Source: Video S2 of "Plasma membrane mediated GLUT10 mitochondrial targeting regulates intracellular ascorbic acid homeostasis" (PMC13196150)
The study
The authors work on glucose transporters in cultured cells, mainly aortic smooth muscle lines. They ask where GLUT10, which carries the oxidised form of vitamin C, is located in the cell, and how oxidative stress affects its location. GLUT1, a related transporter, is filmed for comparison.

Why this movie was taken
It is the GLUT1 counterpart of a GLUT10 movie made the same way. Live A10 cells (rat aortic smooth muscle line) co-express GLUT1 fused to GFP (green) and Mito/dsRed, a red protein carrying a mitochondrial targeting sequence, shown in magenta, which marks mitochondria. Cells were treated with 100 µM H2O2 to cause oxidative stress. Three panels, left to right: GLUT1_GFP, Mito-DsRed, Merge; overlap appears white. Confocal imaging every 1 h for 6 h; the file has 7 frames, which fits 0 to 6 h. No clock is printed, and it is not stated whether the first frame is just before or just after H2O2 was added. Scale bar 10 µm.

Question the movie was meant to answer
Where is GLUT1/GFP in the cell relative to mitochondria, and does this change or stay the same during H2O2 treatment?

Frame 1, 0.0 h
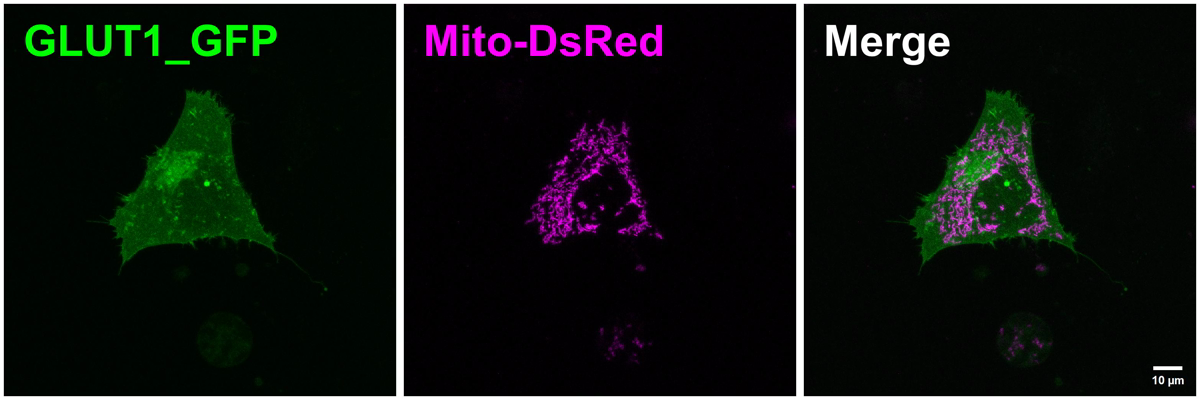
This A10 smooth muscle cell carries GLUT1-GFP mainly where a glucose importer works, at the plasma membrane. The signal spreads over the whole spread cell, even over the nucleus, and traces its thin edge, fine spikes and a long trailing process. GLUT1 is known to be made in the ER, pass through the Golgi and recycle between endosomes and the surface (PMC5695913). The brighter patch beside the nucleus is therefore probably Golgi or recycling endosomes, and the scattered dots are probably endocytic or secretory vesicles, though no marker here identifies them. One much brighter spot, about 2 µm wide, already lies over the nucleus and could be a large endosome or lysosome, or an aggregate of overexpressed protein.

Mito-DsRed shows many short rods and tubules packed around a mostly mitochondria-free nuclear area, with a few lying above or below the nucleus. The two proteins occupy different compartments: GLUT1 extends well beyond the mitochondria to the cell margin, and mitochondria are about a third as dense in the core of its perinuclear patch as around the rest of the nucleus. Pale pixels in the merge are limited mainly to where mitochondria cross the patch. GLUT1 signal over mitochondria can come from membrane above or below them.

H2O2 enters cells and oxidises proteins and lipids, which can alter membrane traffic and fragment mitochondria. The test is whether GLUT1 stays in place or begins to follow the mitochondrial pattern. This cell is well spread and intact, but since H2O2 timing is unstated, it may not be an untreated baseline. A faint, round neighbour with clumped mitochondria may already be unhealthy.

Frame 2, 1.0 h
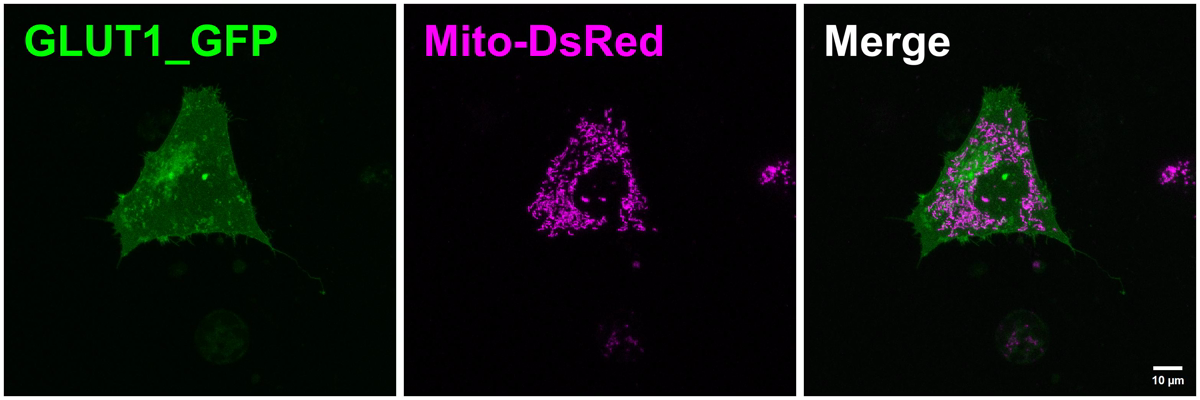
GLUT1 keeps its surface distribution through this first hour, while the mitochondria begin to shift beneath it. GLUT1-GFP still fills the cell out to its edge and along the unbroken trailing process. The patch beside the nucleus looks a little more dotted, and more GLUT1 dots appear in the arm opposite the trailing process, probably from ordinary Golgi or endosomal traffic, though a small focus shift could do the same. These dots do not take on the mitochondrial pattern, and pale merge pixels remain mostly at the patch. The bright spot over the nucleus persists.

The mitochondrial network is still made of short rods and tubules, but its leading edge has advanced into the upper arm, from about 10 to 6 µm short of the tip, as transport along microtubules would do. The pieces look only slightly shorter, and a few are curled. H2O2 at similar doses is known to round up mitochondria through Drp1-driven fission in other cells (PMC5320486), but nothing like that is seen here, and so small a change in one optical section could come from movement or focus.

The cell stays spread and attached, so it is tolerating the treatment so far. A neighbour with clumped mitochondria and faint GLUT1-GFP has come into view, by crawling or by entering the focal plane.

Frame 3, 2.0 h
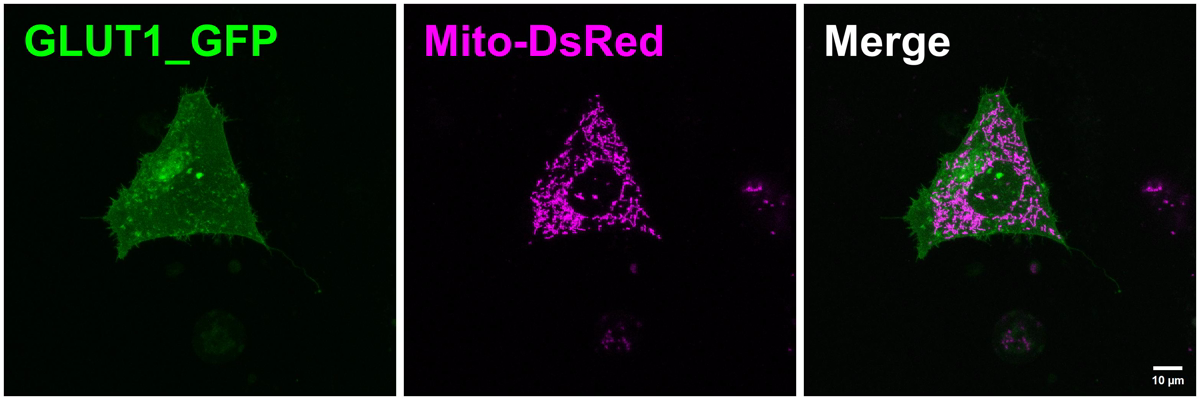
The mitochondria now reach further along the cell's arms, while GLUT1 stays where it was. Rods and thin, partly branched tubules extend into the upper arm to about 2 µm from its tip, and in single file toward the base of the trailing process. This continues the advance that began in the first hour and looks like transport along microtubules, perhaps with some fusion. The pieces are no shorter than an hour ago, so there is no sign of progressive H2O2-driven fission.

GLUT1-GFP still covers the cell to its edge, fine spikes and unbroken trailing process. Its perinuclear patch and scattered dots persist, probably as continuing vesicle traffic, and a small second spot is now visible close to the bright one over the nucleus. GLUT1 already covered the tip and the corner before the mitochondria arrived, and it does not take on their pattern once they are there. Pale merge pixels still sit mainly where mitochondria cross the patch.

The cell remains spread and attached. The neighbour's mitochondria are now closer but dimmer and scattered, from either damage or drift out of focus.

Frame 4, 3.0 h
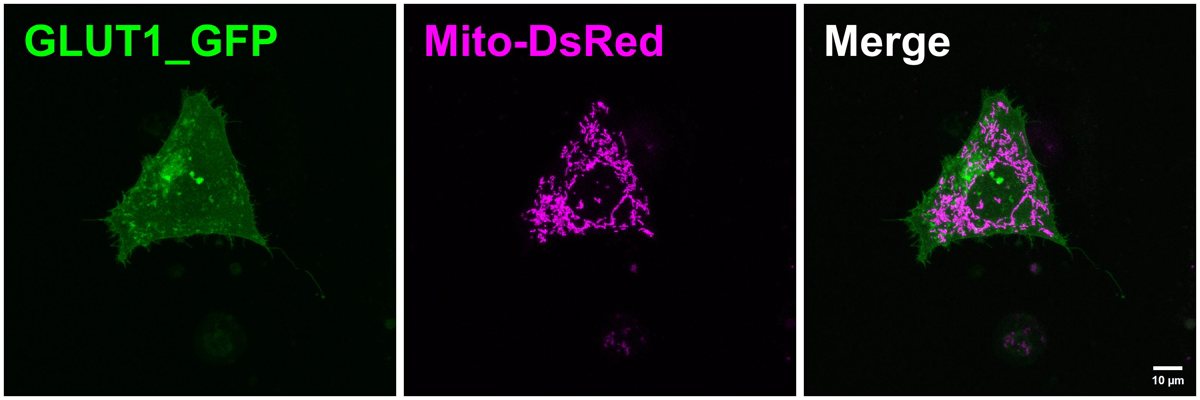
The mitochondria are joining or lining up into longer tubules around the nucleus, while GLUT1 remains on the cell surface. On the side toward the trailing process, short rods have given way to a long, branched strand that curves along the nuclear border, and other mitochondria gather into denser clusters with clearer gaps between them. Fusion, or end-to-end alignment along microtubules, would produce this. Oxidative stress can promote mitochondrial fusion in muscle cells (PMC3704522), but without an untreated cell I can't credit H2O2. Progressive fragmentation now looks unlikely so far.

GLUT1-GFP still reaches the edge and spikes. The bright spot that has lain over the nucleus since the start is slightly larger, and the smaller one beside it is now distinct, probably as endosomes or lysosomes holding internalised GLUT1. They lie where mitochondria are sparse and do not match them, so they aren't evidence of mitochondrial targeting.

The trailing process shows its first gap, about 3 µm wide near its middle, with the distal part and its bright end still in line. It has probably thinned or begun to break there.

The right-hand neighbour has left its earlier place, but an out-of-focus Mito-DsRed haze now lies against the upper flank of the cell. It is probably the same neighbour moving over, which makes a change of focal depth a likelier reason for its earlier dimming.

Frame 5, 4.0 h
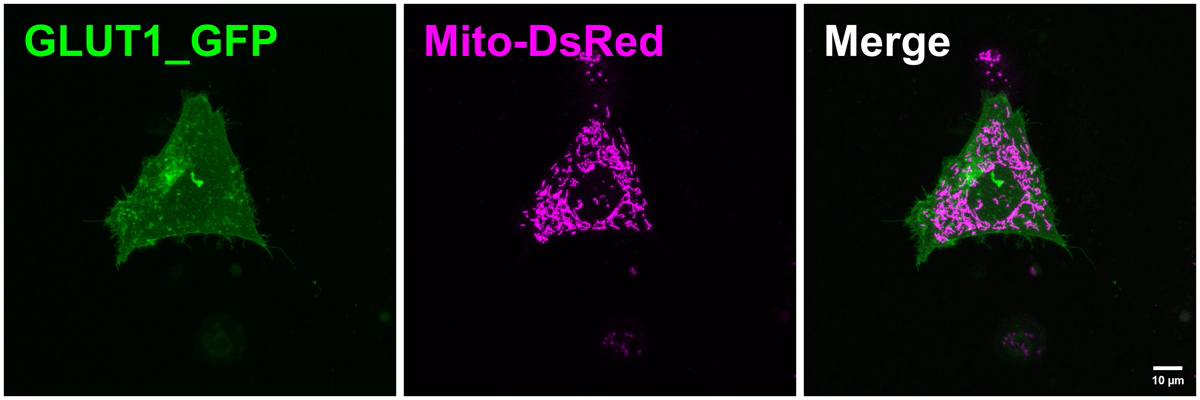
The trailing process breaks while GLUT1 stays over the rest of the cell surface. Its near half, about 13 µm long, still ends where the gap opened at 3 h, and the far half is reduced to separate GLUT1-GFP dots along its former course. Breakage and beading fit this better than retraction, since the attached part has not shortened. The edge and fine spikes elsewhere are intact.

Mitochondria loosen in the upper arm and along the flank beside the patch into shorter, more evenly spaced rods and curled pieces, but stay dense in the arm opposite the process. The long strand is still there, now pressed closely along the nuclear border. Continued transport, fusion and fission would give this mix, and it shows no steady collapse under H2O2.

A faint diffuse Mito-DsRed signal is becoming visible over the nucleus and in the mitochondria-free margin. The cell may be making the protein faster than mitochondria import it, or import may be weakening; light from brighter mitochondria could add to it.

The two bright GLUT1-GFP spots over the nucleus have become one curved body about 6 µm long, probably endosomes or lysosomes that fused or clustered. It does not match the mitochondria, and pale merge pixels stay mainly at the patch and other crossings.

Rounded mitochondria beyond the upper tip lack visible GLUT1-GFP and probably belong to the neighbour that was a haze at the flank at 3 h.

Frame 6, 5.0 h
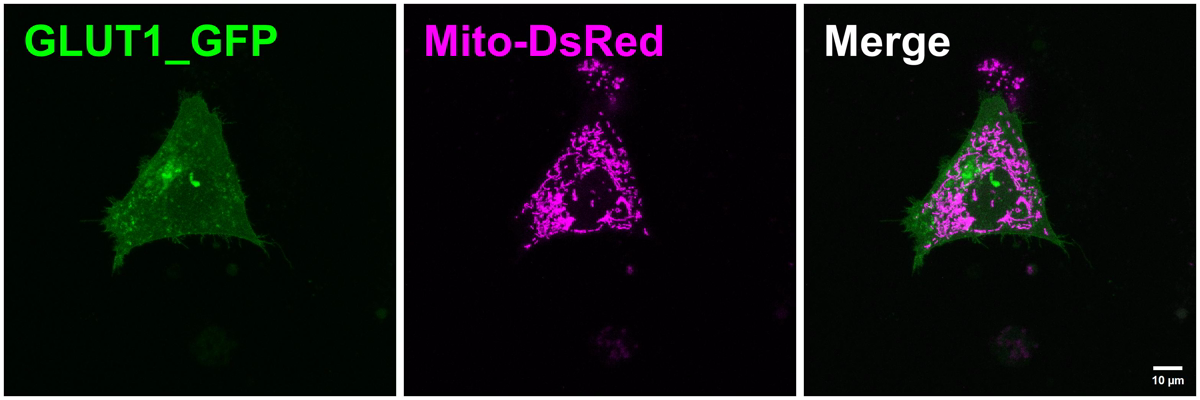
The mitochondria are regrouping again, with dense clusters and long tubules side by side, while GLUT1 stays on the cell surface. Mitochondria have packed into a thick mass beside the nucleus, in the arm opposite the broken process. Thin, continuous strands now run along the flank beside the GLUT1 patch, where there were mainly separate rods, and along the nuclear side nearest the concave cell edge. Transport along microtubules plus some fusion could produce this. Perinuclear clustering is a known response to mitochondrial damage, but the clustering here is local and the long tubules argue against general fragmentation.

Diffuse Mito-DsRed over the nucleus and margin has risen further, faster than the signal in the mitochondria themselves. More of the protein is probably staying outside mitochondria, from overproduction or weaker import, although out-of-focus light may contribute.

GLUT1-GFP still reaches the edge and spikes. Its perinuclear patch is now more compact and sits in a mitochondria-poor pocket bordered by those strands, which supports a separate Golgi or endosomal compartment. The curved body persists, somewhat shorter, and the merge shows no GLUT1 gathering on the clustered mitochondria.

The near half of the trailing process remains, and the dots left by its far half are fading. The cell remains spread and attached. More rounded mitochondria are visible beyond the upper tip, probably as the neighbour moves closer or into focus.

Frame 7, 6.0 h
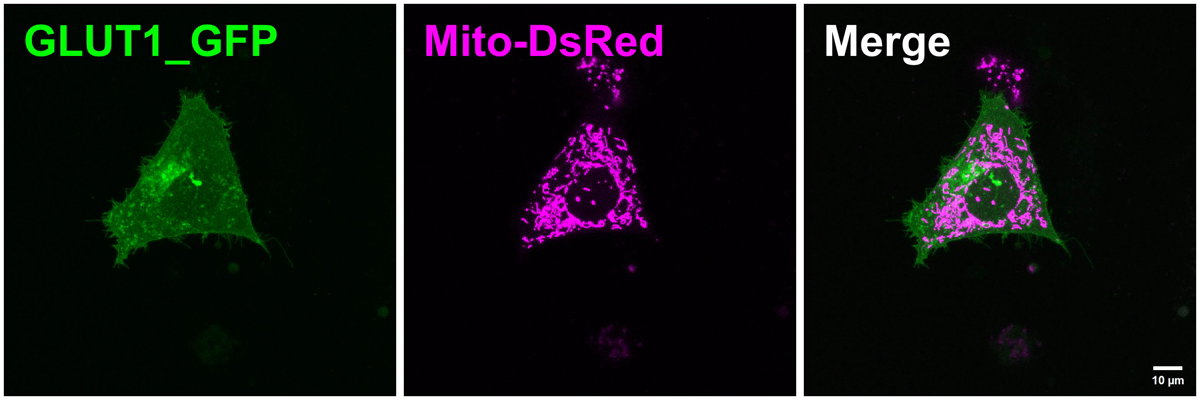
GLUT1 ends the six hours where it began, at the plasma membrane and in perinuclear vesicles, while the mitochondria rearrange once more. The long strands along the flank beside the patch have given way to shorter, curled pieces, and mitochondria now border more of the nucleus, especially on the side nearest the concave cell edge. Transport with continuing fission and fusion would explain this. The network has not fragmented throughout, unlike the rounded mitochondria of the neighbour beyond the tip, which may be less healthy.

GLUT1-GFP's perinuclear patch has spread along the nuclear border, and mitochondria now lie against it. Its core is still only about half as rich in mitochondria as the surrounding perinuclear cytoplasm, so a separate compartment remains the better reading. Pale merge pixels are more than twice as many as an hour ago, around the patch and the dense cluster. Both proteins are brighter in this frame, and fine GLUT1 detail still does not follow the mitochondria, so closer contact and overlap in depth explain the pale areas better than import. The curved body persists.

Diffuse Mito-DsRed remains visible over the nucleus and margin, about as strong relative to the mitochondria as at 5 h.

GLUT1-GFP traces more fine spikes around the upper margin, which suggests an active edge, though the brighter signal also makes spikes easier to see. In this cell, GLUT1 shows no visible shift to mitochondria during H2O2 treatment.

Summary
GLUT1 imports glucose across the plasma membrane and is known to recycle through endosomes (PMC5695913). In this A10 cell, GLUT1-GFP covers the surface to its edge and fine spikes from 0 to 6 h. A perinuclear patch, probably Golgi or recycling endosomes, compacts by 5 h and spreads along the nucleus by 6 h. A bright spot present over the nucleus at 0 h gains a smaller partner by 2 to 3 h, and a curved body about 6 µm long occupies the area from 4 h.

Mitochondria rearrange repeatedly beneath this steady surface pool. They start as short rods and tubules, advance toward the upper tip from 0 to 2 h, form long perinuclear strands at 3 h, loosen in places at 4 h, show both clusters and tubules at 5 h, and border more of the nucleus at 6 h. Transport, fusion and fission probably all contribute, and there is no steady fragmentation. Mito-DsRed brightens, and a diffuse signal appears outside the mitochondria. The trailing process gaps at 3 h and loses its far half by 4 h, but the cell stays spread and attached.

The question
GLUT1-GFP lies mainly at the plasma membrane and in perinuclear and scattered vesicles, and this distribution stays broadly the same during treatment. It does not take on the mitochondrial pattern, even when mitochondria reach the tip (2 h), form strands (3 h) or cluster (5 h). The core of its patch is poorer in mitochondria than its surroundings in every frame. Pale merge pixels occur throughout where mitochondria cross the patch, and more than double at 6 h, when both signals are brighter and the patch touches mitochondria; contact or overlap in depth could explain them.

The movie answers clearly for large-scale redistribution in this cell, best at 0, 3, 5 and 6 h. Overall the answer is partial: it shows one main cell, no untreated control and no stated H2O2 timing, and cannot exclude a small mitochondrial pool. In the study's GLUT10 movie, mitochondria turn from tubules to round bodies by 6 h. Here they stay largely tubular, so the two cells may not have been equally stressed.

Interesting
1. GLUT1-GFP accumulates in a body over the nuclear area, seen as one spot about 2 µm wide at 0 h and a curved structure about 5 to 6 µm long from 4 h. It could be endosomes or lysosomes taking up transporter, or an overexpression aggregate. Confidence in growth is fairly high; in identity, low. Test with LAMP1 or Rab markers, z-stacks and untreated cells.

2. Mito-DsRed in mitochondria rises about 1.6-fold over 6 h, and its diffuse signal over the nucleus rises almost five-fold, while the empty background and the faint round neighbour do not brighten to match. This could mean that the cell makes the protein faster than mitochondria import it, or that H2O2 weakens import by lowering membrane potential; light from brighter mitochondria may add to it. Confidence in the rise is high; in its cause, low. Whether mitochondria also swell cannot be told from their brighter outlines. Test with a membrane-potential dye and the same imaging without H2O2.

3. The trailing process develops a gap at 3 h, and by 4 h everything beyond it is isolated dots, while the near half stays to 6 h and fine spikes persist elsewhere. The cell may lose one attachment yet keep an active edge. Confidence in breakage over retraction is moderate to high; in an H2O2 cause, low. Test with faster imaging of actin and adhesions, with and without H2O2.

